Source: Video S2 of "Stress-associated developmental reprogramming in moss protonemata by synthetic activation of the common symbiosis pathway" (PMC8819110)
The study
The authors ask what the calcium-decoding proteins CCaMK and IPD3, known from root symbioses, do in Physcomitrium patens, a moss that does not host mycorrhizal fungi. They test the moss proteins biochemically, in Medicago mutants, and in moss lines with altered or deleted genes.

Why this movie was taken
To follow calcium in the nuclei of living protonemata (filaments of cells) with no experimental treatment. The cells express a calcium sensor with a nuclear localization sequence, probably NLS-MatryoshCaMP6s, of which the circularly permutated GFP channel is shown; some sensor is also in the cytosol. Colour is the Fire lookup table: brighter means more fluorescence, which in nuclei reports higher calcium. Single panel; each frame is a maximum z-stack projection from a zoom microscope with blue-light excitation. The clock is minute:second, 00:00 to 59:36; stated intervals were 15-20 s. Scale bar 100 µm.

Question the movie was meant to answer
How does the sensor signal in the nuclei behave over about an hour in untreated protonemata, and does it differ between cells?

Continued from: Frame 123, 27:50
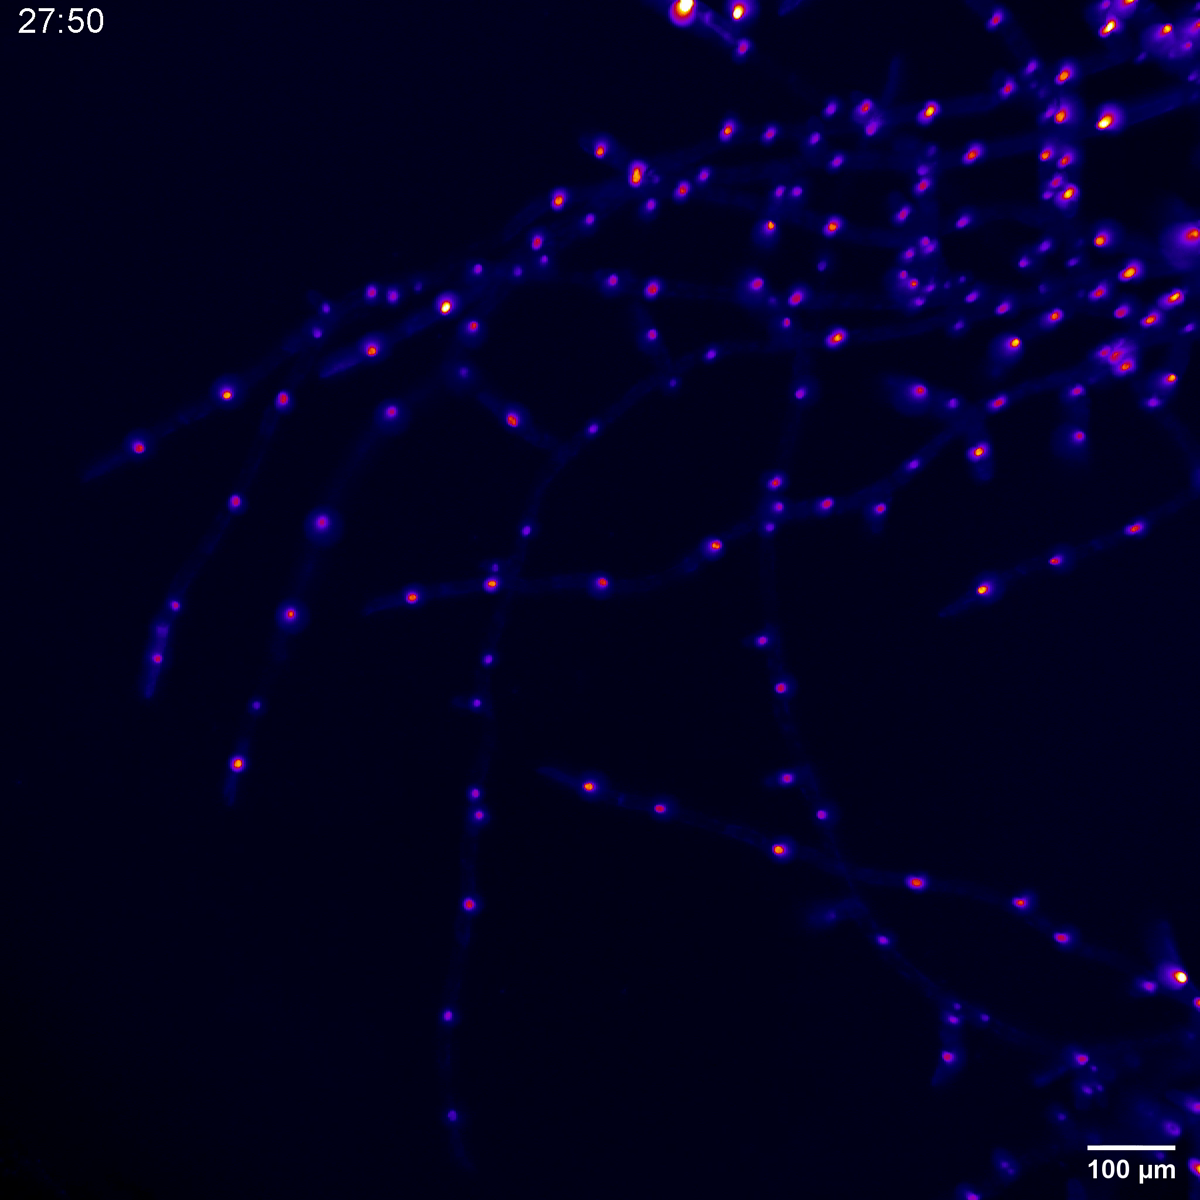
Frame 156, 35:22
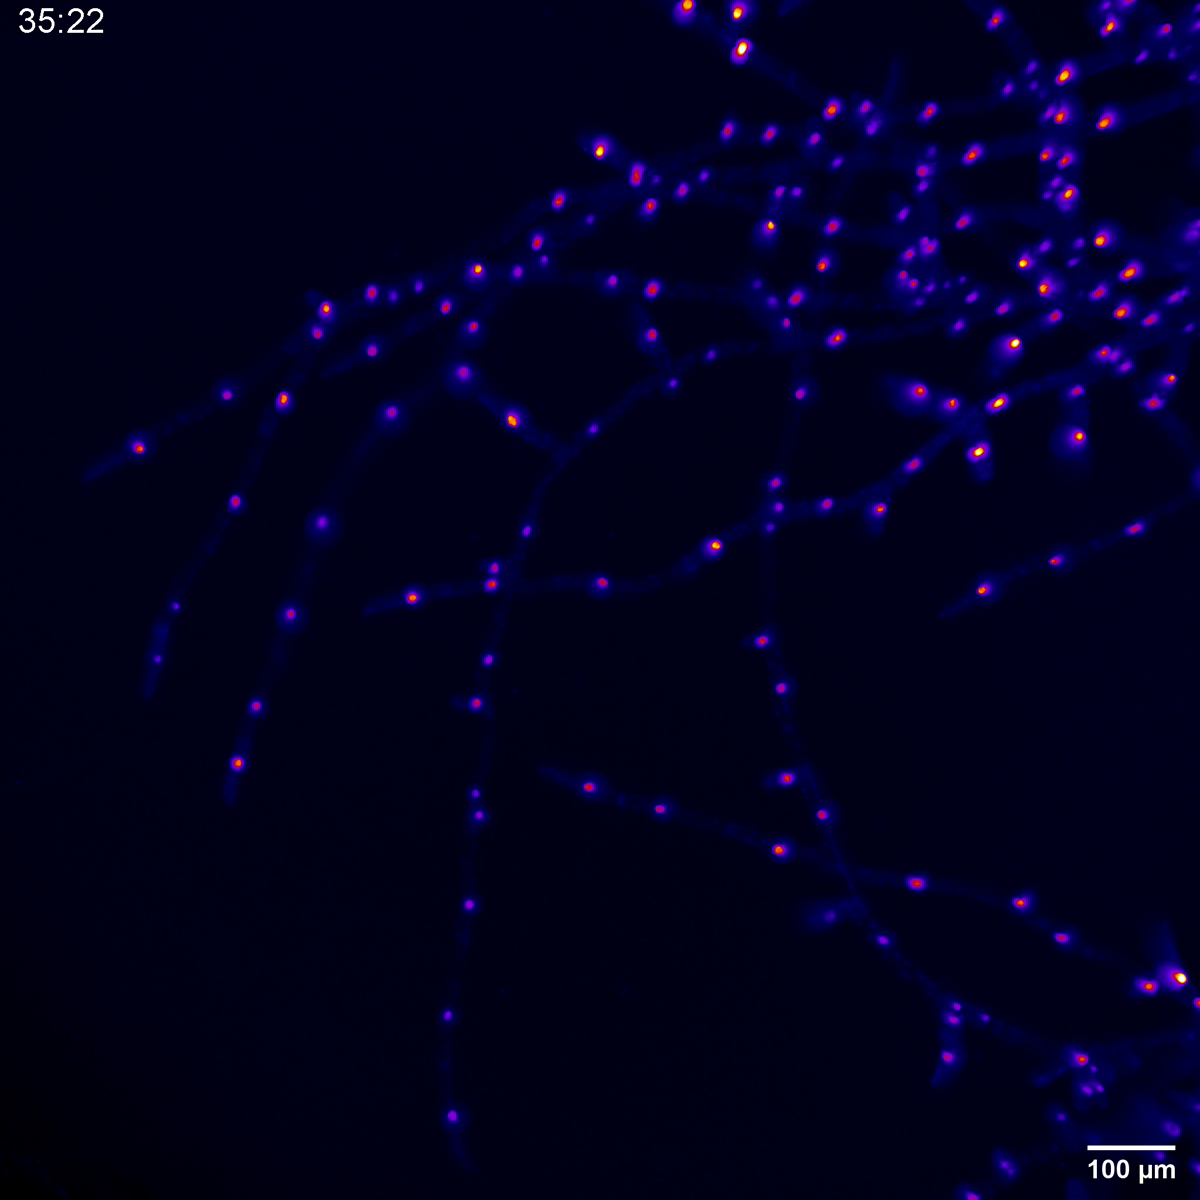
Calcium transients are becoming rarer and longer, and those network cells still spiking repeat about every five minutes. In the dense network, one nucleus and its surrounding cytosol brighten by 29:08, return to a low signal, then brighten again at 34:23; another peaks at 30:27 and again by 35:22. A nearby cluster recovers and surges again sooner, around 32:44, while one nucleus stays bright almost throughout. The cells therefore share no common period, probably because each refills its stores, clears calcium and regains excitability at its own rate. Most outer-filament cells, so active earlier, now hold a low, slowly drifting signal.

Coupling continues. A branch-point cell at the network's edge brightens by 34:23, and neighbours on diverging branches follow by 35:22, as expected if a messenger crosses plasmodesmata. In the short two-celled filament beside the leftmost ones, calcium passes tipward, with the apical cell peaking around 29:08. The long descending filament's tip cell fires near 31:26 without any clear response behind it, so a tip spike need not start a relay.

As calcium falls in the divided apical cell, both daughter nuclei stay compact and have stopped moving apart, about 64 µm.

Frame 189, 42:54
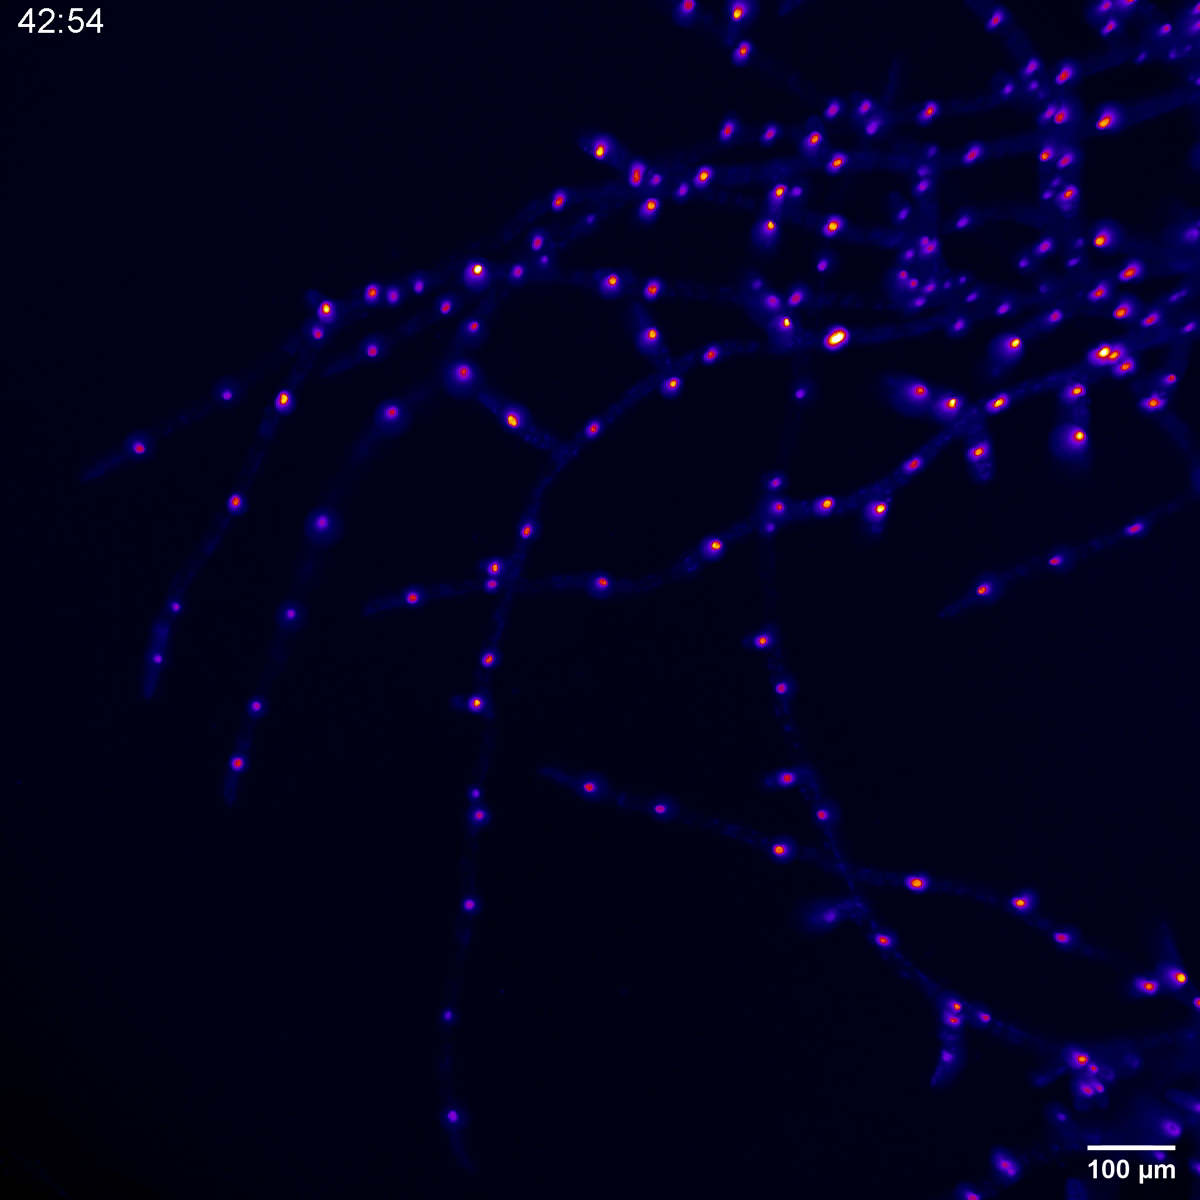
A calcium relay now runs along the network-side half of the long descending filament. Two neighbouring cells on the network side of its side branch rise together by 40:16, a cell nearer the network and the network nucleus on that line follow by 40:56, the junction cell fires by 41:35, and that network nucleus becomes the brightest in view. The cell between the first pair and the side branch brightens only by 42:14, so spread probably ran both ways. This covers more than 100 µm within one 20-second step, several micrometres per second, which suits calcium release regenerated cell by cell. The tipward cells stay dim, so they may be refractory or below threshold. This start behind the tip weakens my idea that the same most excitable cell opens each round.

In the filament crossing the long one, a side-branch cell near the network brightens by 39:18, then its main-filament neighbour by 39:37 and, more weakly, the branch-point cell by 40:56. Many of these cells stay elevated instead of recovering within a minute or two.

Elsewhere timing is individual. One network cell spikes near 39:57 and recovers by 42:54, while another stays elevated for minutes. The two sister cells from the division are quiet, their nuclei compact.

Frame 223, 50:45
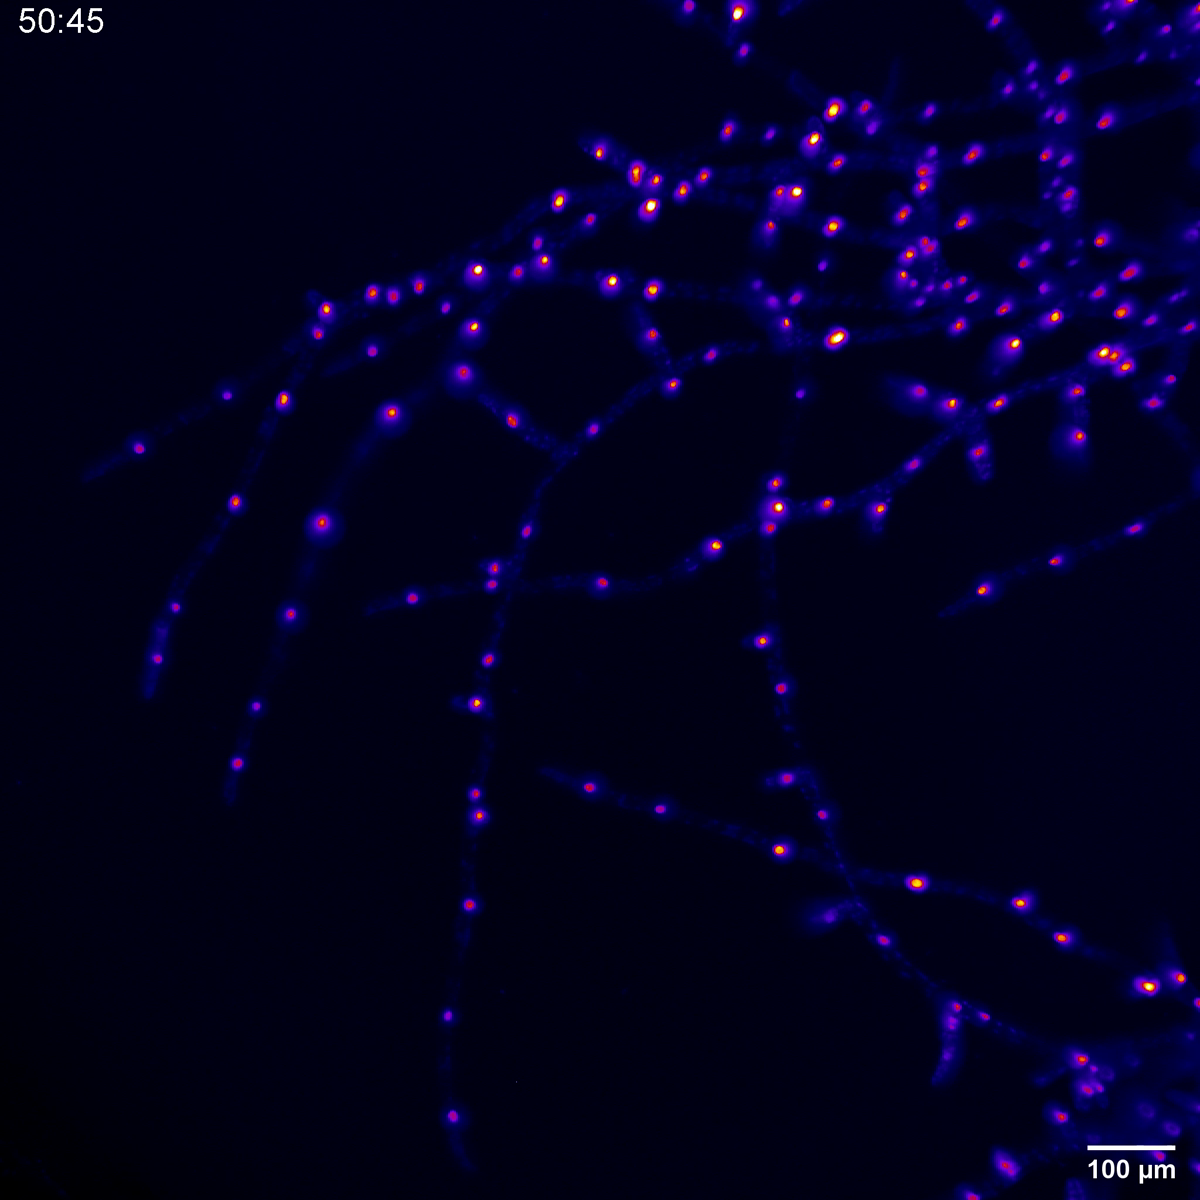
The cells now vary widely in how long they keep calcium high, and most that rise stay elevated. One dense-network nucleus spikes at 45:31 and has recovered by 46:49, whereas the network nucleus that became brightest at the end of the last relay is still intense at 50:45, so I should not treat it as a simple passing pulse. Prolonged release or slow clearance could sustain it, though display saturation may hide oscillations.

A slow tipward relay probably enters the outer filament beside the divided cell. The cells at its network end brighten between about 43:30 and 44:12, the next tipward by 44:52, and its neighbour gains a cytosolic halo by 48:08. The next cell rises only weakly near 50:45, and the apex does not respond. Along the network's outer edge, several cells also fire between 43:52 and 48:08 and remain bright.

At the filament crossing, one cell surges by 47:09 as adjacent compact nuclei rise modestly, while cells further along the network-bound filament stay low. In the long descending filament, the previously dim cells behind the tip gain a little calcium, so they were not lastingly refractory. The two sister cells remain quiet, with compact nuclei.

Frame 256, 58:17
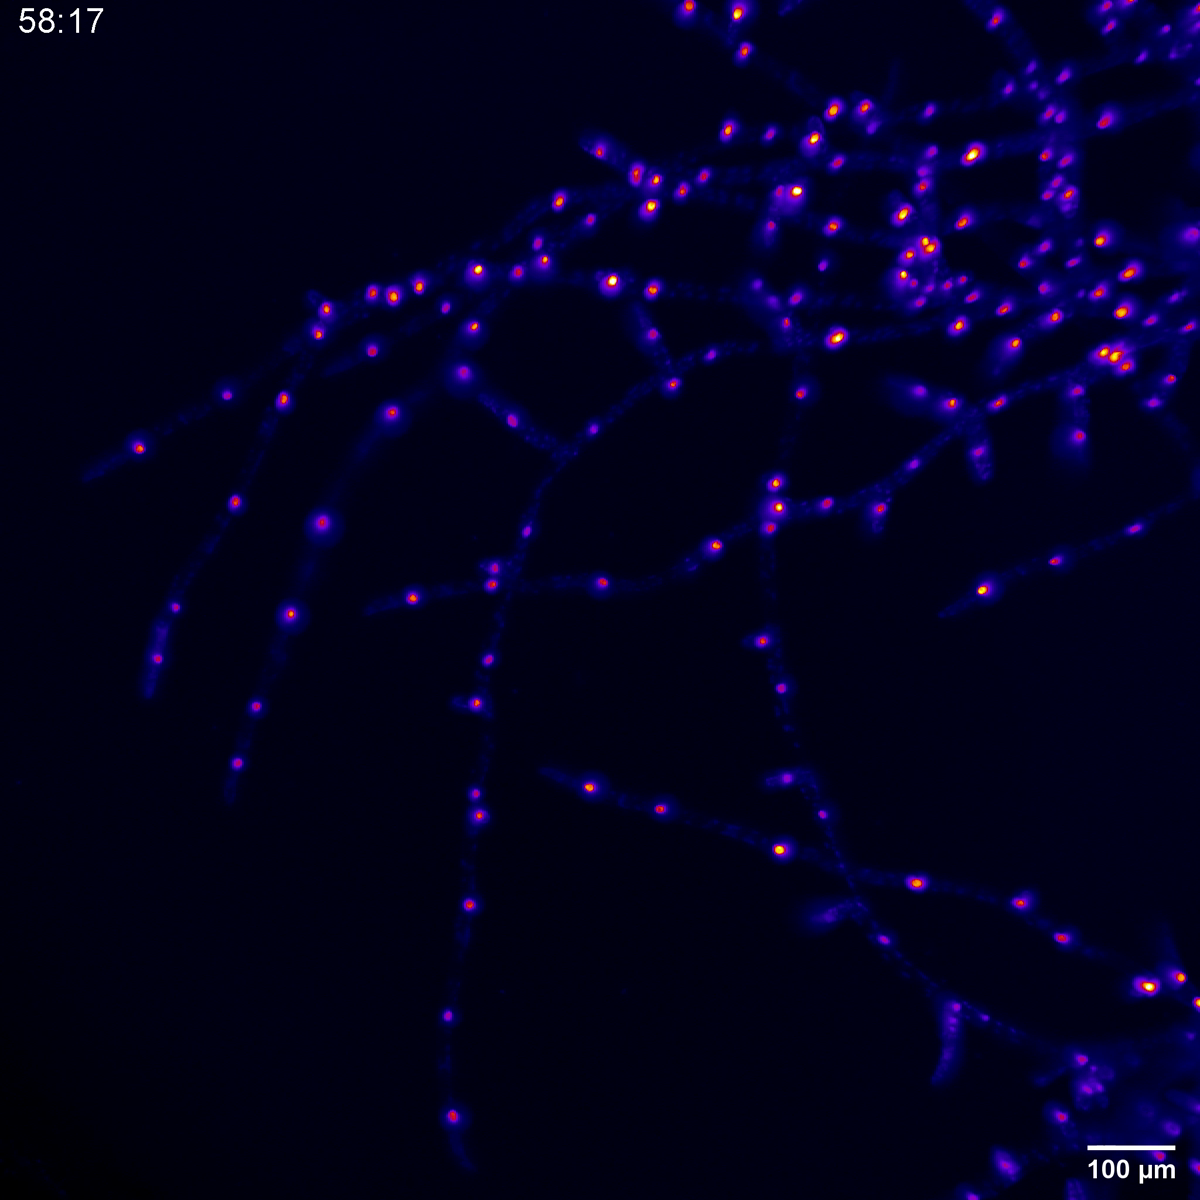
Nuclear calcium remains active after nearly an hour without added treatment, but many rises now last minutes instead of passing quickly. In the dense network, one nucleus brightens strongly by 52:04 and a tight cluster beside it follows by 53:22; all are still elevated at 58:17. A separate nucleus nearby surges only around 57:18. Sustained release or slow clearance could explain these plateaus, and such late rises show that bleaching has not masked the activity.

In the outer filament beside the divided cell, the haloed cell dims as its tipward neighbour brightens, and the next cell gains slightly, so that relay had not ended as I suggested. The lower filament behaves similarly in part: three mid-filament cells fall while the three nearest the apex rise, although one cell at its network end also stays high. Above the filament crossing, a previously low nucleus also brightens, perhaps a delayed response.

Some apical cells rise modestly, including the leftmost and the long filament's. The two sister cells barely change, and their nuclei keep a steady spacing of about 63 µm, as expected once division and nuclear repositioning are complete.

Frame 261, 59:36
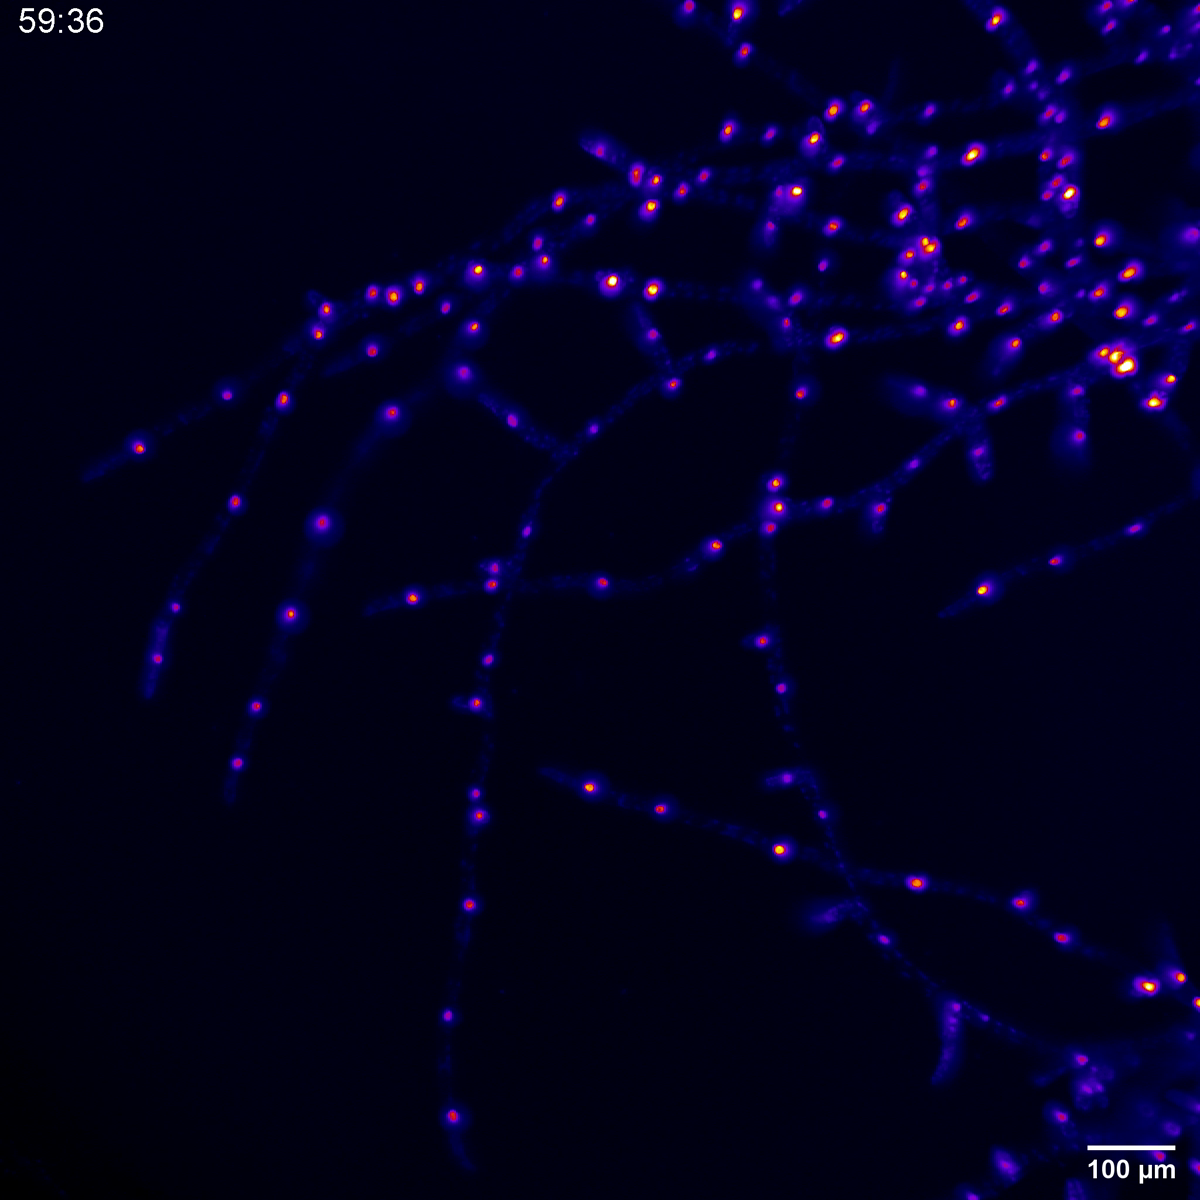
Calcium is still surging in new cells at the end of the hour, now mostly within the dense network. At its outer edge, one nucleus brightens by 58:56. Between 59:16 and 59:36, a nearby nucleus and one nucleus in the adjacent cluster surge abruptly with glowing surroundings. This order would fit spread between coupled cells, but overlapping filaments hide whether they connect. Over the same 20 seconds, two distant nuclei also surge, one beside a nucleus already on a plateau, so there are probably several independent starts.

Rises this fast beside plateaus lasting minutes suggest sudden, self-amplifying release followed by clearance that varies between cells. The outer filaments barely change, and the two sister nuclei stay compact and well apart.

Across the hour, these untreated cells show repeated nuclear calcium rises without a common beat, often with cytosolic signal: frequent and brief around ten to twenty minutes, then rarer and longer. No added symbiotic signal is needed, though the blue excitation light could contribute. Whether CCaMK decodes these rises cannot be judged here.

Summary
Protonemata are filaments of coupled cells, each usually with one nucleus, where calcium brightens the sensor by binding it. Over the hour, these untreated cells repeatedly raised nuclear calcium, usually with some cytosolic signal, then cleared it. Most nuclei dimmed together from 00:00 to 01:18, and the dense network followed by 02:56. This is probably recovery from blue light or handling, with some bleaching. In other moss colonies, blue excitation gave a first-minute calcium response, about ten quiet minutes, then slow waves between cells, but only at night after long dark adaptation (PMC12944216).

A few cells fired from 01:38 and many from about 04:35. Activity peaked around 10–13 minutes, when most rises lasted one to two minutes and many cells repeated every four to six minutes. Rises frequently appeared in neighbouring cells 20–60 seconds apart, in either direction (07:12–08:11, 16:22–18:20, 40:16–42:14). This suggests relays through plasmodesmata, though independent timing explains some. Some outer filaments repeated their firing order about eight minutes later (by 27:50). After about 28 minutes transients were roughly five times rarer than at the peak, and those at 40–50 minutes typically lasted about eight minutes, so late surges sat beside long plateaus.

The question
The movie clearly shows that nuclear signal is dynamic without treatment and differs between cells. Nuclei rise and fall repeatedly; individual cells can be fairly regular, but they share no common rhythm. At 08:11 most network nuclei are dim while scattered outer nuclei are bright; by 14:04 many network nuclei have recovered and a different set is bright. Some cells spike briefly, some stay high for minutes, and some barely change. Reversible brightening through 59:36 rules out bleaching as the main cause.

It answers only partly whether this is spontaneous nuclear calcium spiking. Blue light could provoke it, cytosolic signal often rises too, one displayed channel cannot correct for sensor amount, and sampling every 20 seconds misses faster oscillations. The slowdown could be cell adaptation or an effect of an hour's illumination. It does not test CCaMK or IPD3.

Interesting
1. Relays run both ways and start in different cells. From 3 to 21 minutes, 46% of rises had a rise in the adjacent cell within a minute, against about 32% when the timing was shuffled. Calcium may be regenerated cell by cell after a messenger crosses plasmodesmata. I am moderately sure some are linked, but many near-coincidences are chance; faster imaging, closing plasmodesmata or laser-ablating one cell would test this.

2. One apical cell finished dividing on film. Its diffuse sensor at 00:00 gives way by 04:15 to two compact spots flanking a fixed patch. They part nearly symmetrically, from 31 µm to 56 µm at 15:03 and about 65 µm at 27:50, then stay put and flash together when calcium rises. I am confident these are daughter nuclei. A short lower side branch also loses its compact nucleus, but gradually over some fifteen minutes, which fits falling nuclear calcium better than sudden envelope breakdown. Histone and microtubule markers would test both, and show whether calcium changes accompany division.

3. Apical cells do not measurably advance between 00:00 and 59:36, although fast-growing caulonemata of this moss extend about 20 µm per hour and slower chloronemata about 6 µm (PMC3476433). Imaging light or sustained calcium activity may stop growth, or these may be slow tips. I am moderately unsure because tips are faint; brightfield growth measurements at several light doses would test it.

